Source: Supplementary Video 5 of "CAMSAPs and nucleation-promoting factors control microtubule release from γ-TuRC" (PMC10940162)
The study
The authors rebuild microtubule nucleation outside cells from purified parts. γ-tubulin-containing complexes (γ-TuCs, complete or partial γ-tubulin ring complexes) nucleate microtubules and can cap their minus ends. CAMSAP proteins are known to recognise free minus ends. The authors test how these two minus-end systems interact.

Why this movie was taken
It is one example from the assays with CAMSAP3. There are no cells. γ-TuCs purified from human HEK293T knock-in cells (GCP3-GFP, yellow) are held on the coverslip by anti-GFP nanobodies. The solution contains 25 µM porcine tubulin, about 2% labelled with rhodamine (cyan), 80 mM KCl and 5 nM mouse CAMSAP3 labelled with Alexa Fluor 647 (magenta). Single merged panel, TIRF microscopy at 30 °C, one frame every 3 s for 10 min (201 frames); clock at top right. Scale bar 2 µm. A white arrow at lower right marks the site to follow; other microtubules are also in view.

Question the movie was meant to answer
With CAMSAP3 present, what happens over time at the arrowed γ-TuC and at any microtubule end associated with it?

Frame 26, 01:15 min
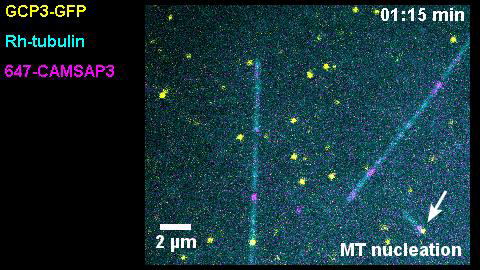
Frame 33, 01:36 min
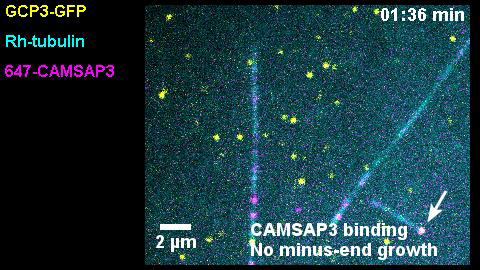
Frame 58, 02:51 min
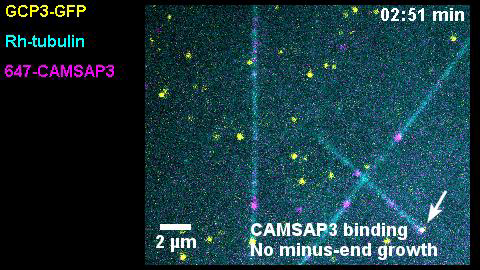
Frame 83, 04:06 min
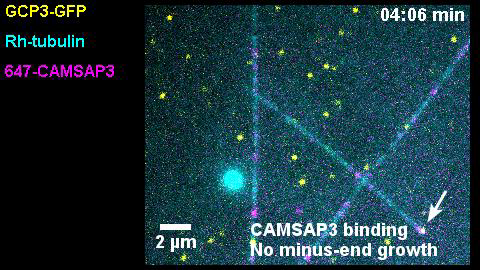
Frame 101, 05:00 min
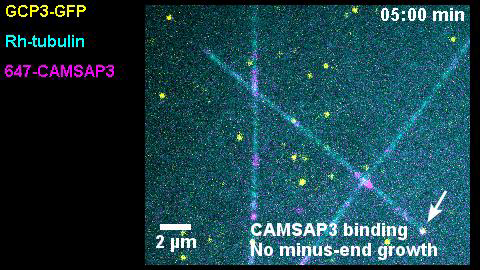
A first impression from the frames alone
CAMSAP3 and γ-TuC share one anchored, non-growing minus end for about 8.5 minutes without release. In the frames, GCP3 and CAMSAP3 overlap at an unmoved base from about 01:27 to 10:00 while the plus end grows beyond 22 µm. No polymer emerges behind GCP3 and no lengthening CAMSAP3 stretch forms. CAMSAPs are known for recognising free minus ends, so long co-residence suggests a state in which CAMSAP3 has access but tubulin addition stays blocked. Inference: part of the end is exposed while enough γ-tubulin contacts remain. Overlap at light-microscope resolution cannot separate the terminal tubulins from nearby lattice or from γ-TuC itself.

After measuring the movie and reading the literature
CAMSAP3 sits on an anchored, non-growing microtubule end
At one microtubule, a protein known for recognising free starting ends settled beside the complex that made the microtubule and stayed about 8.6 minutes without freeing it or making that end grow, an outcome the authors already report, plot and explain.

First, what cannot be settled: this movie cannot show which tubulins CAMSAP3 touches, whether the ring is complete, or which γ-tubulin contacts remain. One of 34 shaft windows holds CAMSAP3 as persistently as the base, and slightly more brightly, so persistence alone does not identify a minus end.

γ-Tubulin complexes cap the microtubule ends they make, and CAMSAPs are known for binding free minus ends. The first reader noticed both on one end for most of the movie with nothing further happening. That is true for this one end, and it is what the authors chose the movie to show.

I separated the colours and straightened the image along the microtubule. Before nucleation the arrowed complex carries no CAMSAP3 above bleed-through. Sustained binding starts at frame 29 (01:24) and is present in 173 of 173 later frames, about 516 s. Five of five other GCP3 spots stay at 10-16 grey levels, against 76 here. Over four blocks the minus edge shows no outward movement beyond about 0.02 µm, within error, while the plus end reaches the edge of the view at 22 µm. The same measurement catches release in Video 7, where CAMSAP3 behind the complex climbs from 0 to 109.

Two of five other movies contain a similar event. With CAMSAP3 plus CLASP2 the base exceeds 14 of 14 shaft windows; with CAMSAP1 the signal is as bright 10 px up the shaft. The CAMSAP2, CDK5RAP2 and chTOG sections do not show it.

The CAMSAP3-GCP3 offset, 30-95 nm along the axis, is mostly no larger than the sideways offset, and for part of the movie extra CAMSAP3 sits 0.3-0.4 µm up the shaft. Nearby lattice therefore stays a real rival.

The best explanation is that some minus-end sites are accessible while remaining contacts hold the end shut. Co-residence and lack of growth are seen; the mechanism is inferred. It is also the authors' model (Fig. 8f, Discussion). Extended Data Fig. 3e appears to plot this same microtubule, captioned as CAMSAP3 failing to displace γ-TuC. About 60% of CAMSAP3-bound ends are reported not to grow within ten minutes, Fig. 5 counts the same outcome with other factors, and Fig. 6 finds similar complex sizes whether or not release follows. The nearest independent paper places CAMSAP2 on asymmetric γ-TuRC-capped ends.

Nothing substantial is left as new: one dwell, cut off by the end of filming, longer than the 350 s longest reported delay. The observation is real, ordinary for this assay and already reported.

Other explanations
1. CAMSAP3 on lattice next to the cap rather than on the end. For: extra CAMSAP3 0.3-0.4 µm up the shaft in frames 61-110; equally persistent site at 5.6 µm; CAMSAP1 signal equal 10 px up the shaft in Video 9. Against: the main peak stays within about 0.1 µm of GCP3 and the shaft is otherwise low. Untested at molecular scale. Probability 0.2.
2. Detached end held at the spot by surface contact, with minus-end growth just absent. For: attachment is inferred only from position. Against: released ends in Videos 3, 4 and 7 (3 of 3) extend a CAMSAP3 stretch or move away. Probability 0.07.
3. CAMSAP3 or an aggregate on the γ-TuC or glass. For: an off-microtubule magenta spot exists. Against: none at this GCP3 before the microtubule appeared; 5 of 5 other GCP3 spots at bleed-through level. Probability 0.06.
4. Bleed-through, repeated frames or display artefact. Against: controls; no repeated frames. Probability 0.02.

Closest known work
Nearest: the source, PMC10940162 (opened): same event, same count class, same explanation. Left as new: only one censored dwell value (516 s) and an uninformative offset.
- PMC11099078 (opened at the CAMSAP passages; EMBO J 2024): cryo-EM of γ-TuRC-capped minus ends, asymmetric and misaligned; CAMSAP2 prefers the capped end. Same idea of access to a capped end. Differs: CAMSAP2, Xenopus extract, purified capped ends rather than live nucleation with CAMSAP3.
- PMC9930161 (opened at passages): γ-TuRC stays on nucleated microtubules for tens of minutes; the passages read do not concern CAMSAP.
- PMC7280788 (opened at passages): γ-TuRC-anchored minus ends do not grow, while seed minus ends grow at 7 nm/s; no CAMSAP in the passages read.
- PMC6868217 (abstract opening only, not opened): CAMSAP CKK domains and minus-end tubulin conformations.

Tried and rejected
- Offset between CAMSAP3 and GCP3 as evidence for lattice binding: rejected, the sideways offset is as large in most blocks.
- Base occupancy as unique to the minus end: weakened, 1 of 34 shaft windows matches it, and the CAMSAP1 event is as bright 10 px up the shaft.
- Bleed-through and repeated frames: rejected.
- Dwell beyond 350 s as a new class: rejected, one censored event, and about 60% of bound ends are already reported not to grow.
- Partial ring as the reason for no release: not testable here; Fig. 6i shows overlapping GFP counts.

